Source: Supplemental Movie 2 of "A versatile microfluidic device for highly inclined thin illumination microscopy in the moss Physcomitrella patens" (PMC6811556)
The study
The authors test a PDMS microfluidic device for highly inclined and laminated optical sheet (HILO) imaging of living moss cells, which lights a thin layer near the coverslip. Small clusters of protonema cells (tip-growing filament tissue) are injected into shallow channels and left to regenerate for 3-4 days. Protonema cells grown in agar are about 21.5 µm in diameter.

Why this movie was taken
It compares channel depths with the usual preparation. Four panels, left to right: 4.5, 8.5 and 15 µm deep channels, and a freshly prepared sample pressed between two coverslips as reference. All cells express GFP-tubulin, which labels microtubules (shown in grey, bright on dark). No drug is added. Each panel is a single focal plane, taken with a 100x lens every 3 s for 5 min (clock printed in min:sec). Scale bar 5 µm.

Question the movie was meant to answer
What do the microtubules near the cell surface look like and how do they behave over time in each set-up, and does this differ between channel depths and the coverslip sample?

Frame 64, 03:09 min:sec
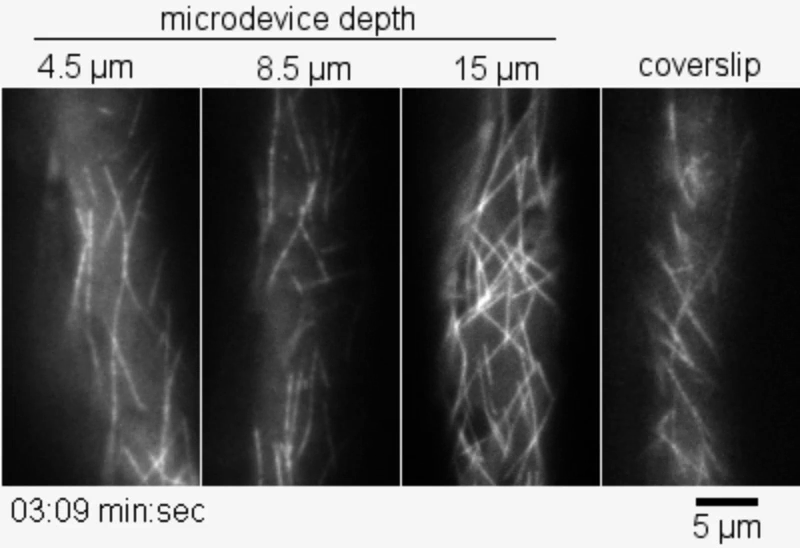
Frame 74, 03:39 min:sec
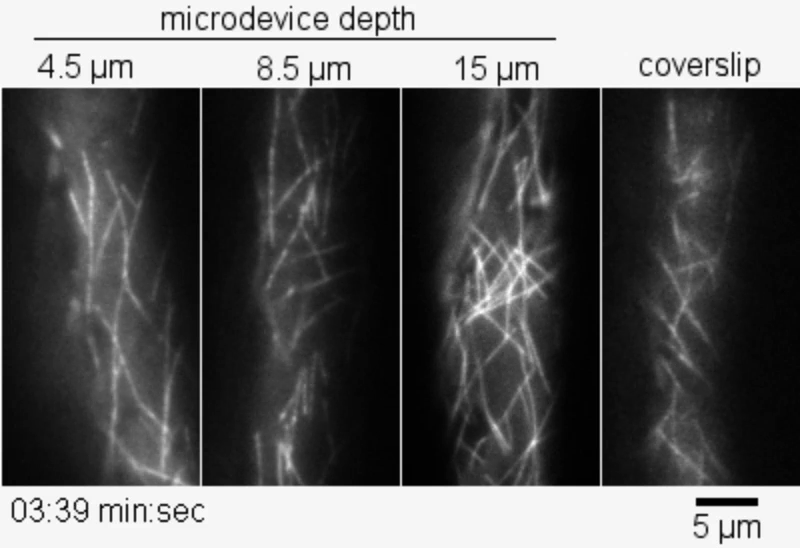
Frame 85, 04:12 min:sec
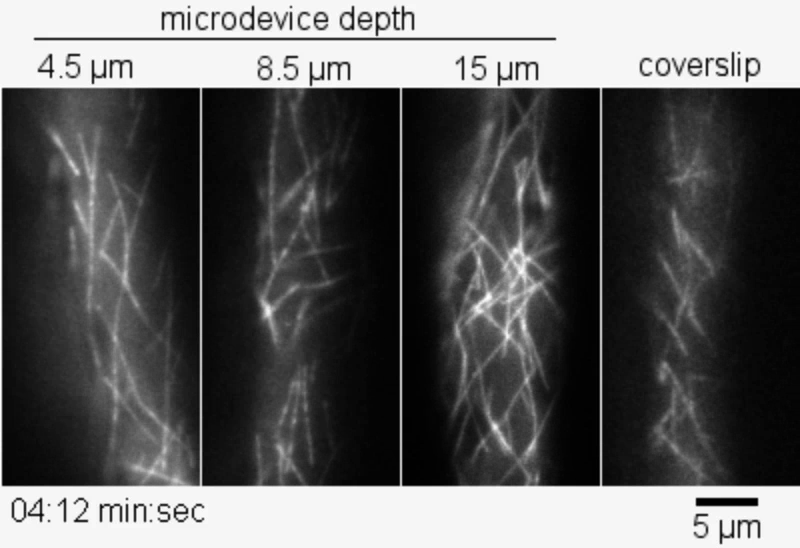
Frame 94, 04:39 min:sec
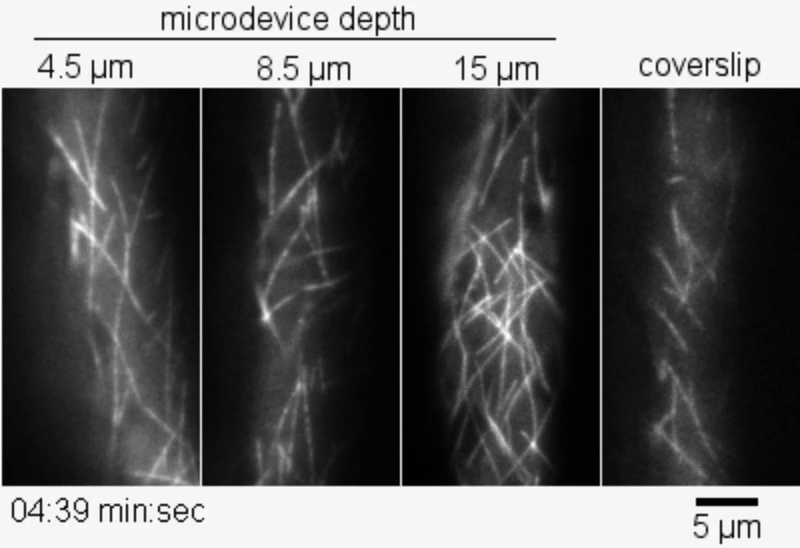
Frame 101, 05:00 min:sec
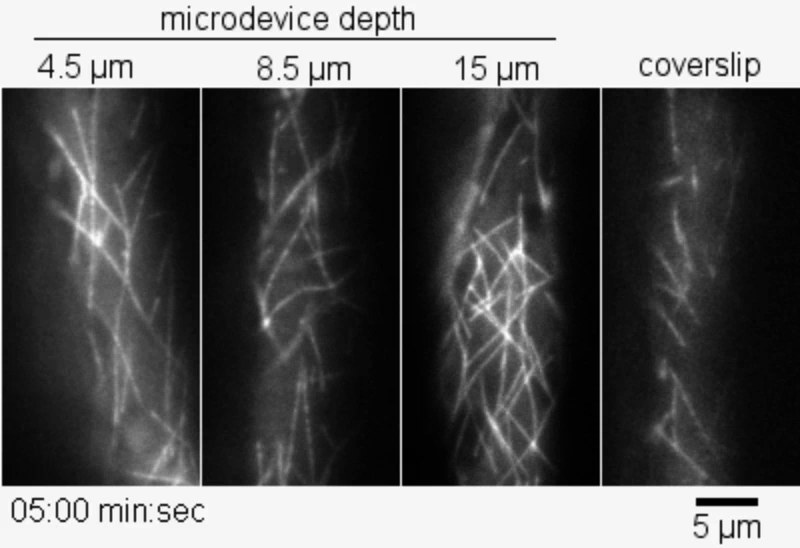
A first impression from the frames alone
A compact flank focus persists while one of its arms shrinks back to it and regrows outward. Seen: the focus forms where oblique filaments meet by about 03:57 and stays bright to 05:00. One arm breaks, shrinks to a roughly 1 µm stub at the focus by 04:24, then regrows away from it and closes the gap by about 04:45. Established: interphase plant cells lack centrosomes and nucleate microtubules at dispersed sites. Inference: a shrinking and regrowing outer end suggests that its plus end points outward and its base is held at the focus. The focus may therefore be a small, temporary nucleation or minus-end anchoring site. A simple overlap with a rescued end is the main alternative.

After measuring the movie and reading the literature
Bright microtubule node with one regrowing arm
In one moss cell a bright spot lights up where two brightness fronts running toward each other along the cell edge meet, and one attached filament later shrinks toward the spot and regrows, which fits ordinary filament overlap and regrowth, though the direction of the filaments was never marked.

Not tested first: no EB1, γ-tubulin or minus-end marker was imaged, so filament direction and anchoring cannot be shown. This is one focus and one shrink-and-regrow cycle in one cell; the full sequence was seen in 0 of 3 other movies opened.

The first reader's description holds. In the 8.5 µm channel a compact bright spot appears on the left flank at frames 80-81 and lasts to the end, with one dip at frame 91. The right-hand arm parts at frame 88, is reduced to a stub of roughly 1 µm at frames 89-90, and the gap closes by frame 96, 04:45. Clipping is negligible and there is no focus jump when the spot appears.

The proposed meaning, a small nucleation or minus-end anchoring site, is not supported, but it is not excluded. Such a site predicts arms growing away from it. One of three arms does, the right one. Along the other two, bright fronts move toward the site between frames 74 and 80, and the spot lights up as they meet. These may be growing ends, but the upper front jumps more than 1 µm in one frame, a dim filament was already there, and the lower front's speed runs from 0.12 to 0.23 µm/s with threshold once plateau points are left out. Zippering or bundling would fit as well.

The right-arm gap has two moving ends. Both retreat, then the stub advances outward at about 0.07 µm/s and the outer piece inward at about 0.06 µm/s before slowing. That favours two overlapping filaments with separate rescues over one filament anchored at the spot. Both rates are about half the growth rate reported for this channel, 0.132 µm/s, which counts against simple plus-end growth.

Brightness does not decide it. The spot is 0.63-0.96 of the sum of its arms in frames 80-101, but other multi-arm maxima in the panel have a median of 0.54, and five frames of the focus exceed their 90th percentile. A moderate surplus is possible. The spot also drifts 0.8 µm, which speaks against a firm anchor.

In Movie 5 one bright node sends out an arm after drug washout; the shrink-and-regrow part was absent.

The paper compares growth rates and shows stills, and does not mention the node. Encounters, bundling, catastrophe at meeting points and shrinkage from both ends in moss are known. I judge this a real, ordinary-looking single event. EB1 with a γ-tubulin marker would settle it.

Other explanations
1. Small nucleation or minus-end anchoring site (about 15%). For: outward regrowth of 1 of 3 arms; brightness above the typical node; an outgoing arm at one Movie 5 node; slight filling from the focus outward at frames 84-87, ambiguous because a bright segment swings in at the same time. Against: inward fronts in 2 of 3 arms, drift of the site, opposite end of the right gap also advancing inward. Not excluded without markers.
2. Zippering or motor/crosslinker bundling that pulls filaments into a node (about 15%; overlaps with the best explanation). For: fast, jumpy upper front, dim filament already present, a side spur at frames 78-79. Not tested.
3. Severing of the right arm, then regrowth (about 5%). For: the gap opens mid-arm within one or two frames. Against: a new minus end is not expected to regrow. No katanin marker.
4. Focus or depth change. Sharp ends and stepwise gap kinetics argue against it for the gap; it is not excluded for the first faint appearance of the flank filaments at frames 73-76, when several filaments brighten together.

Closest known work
Nearest opened: PMC4715342 (passages), Arabidopsis cortical microtubules: encounters lead to crossover, stalling, bundling or catastrophe, about 87% of catastrophes follow an encounter, severing at crossovers discussed. Same: behaviour at meeting points. Differs: flowering-plant cortex; no persistent bright moss node with a retained, regrowing arm.
PMC5944918 (opened, passages): P. patens microtubules that depolymerise from both ends or undergo catastrophe after growth; fast ends 7.9, slow 1.7 µm/min. Same organism and end dynamics; no node.
PMC8298521 (opened, passages): mentions microtubule foci in gravistimulated tip cells; a different structure.
PMC5371999 (opened, passages): cites Nakaoka 2015 (cytoplasmic and branching nucleation in P. patens) and Smirnova and Bajer 1994 (converging centres in Haemanthus). A title search did not find the Nakaoka paper; neither was read, and both could be closer.
PMC8211667, PMC10095862: search abstracts only.
Left as new: only the single documented example in a moss protonema cell; no new mechanism.

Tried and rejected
Focus jump or saturation as the cause of the bright spot: not supported. First brightness survey of other nodes was contaminated by panel borders and then stopped with an error; redone in a check. Tracking of long-lived maxima gave 25-60 per panel, including speckles and edge points, so it is not used. Stub thresholds of 95 and 105 became unstable, and at 105 the regrowth slope turned negative as the arm dimmed; threshold 85 in a check was used. Withdrawn on re-check: that front speeds match the paper's growth rate closely, and that a large tubulin surplus is excluded by the arm sum.

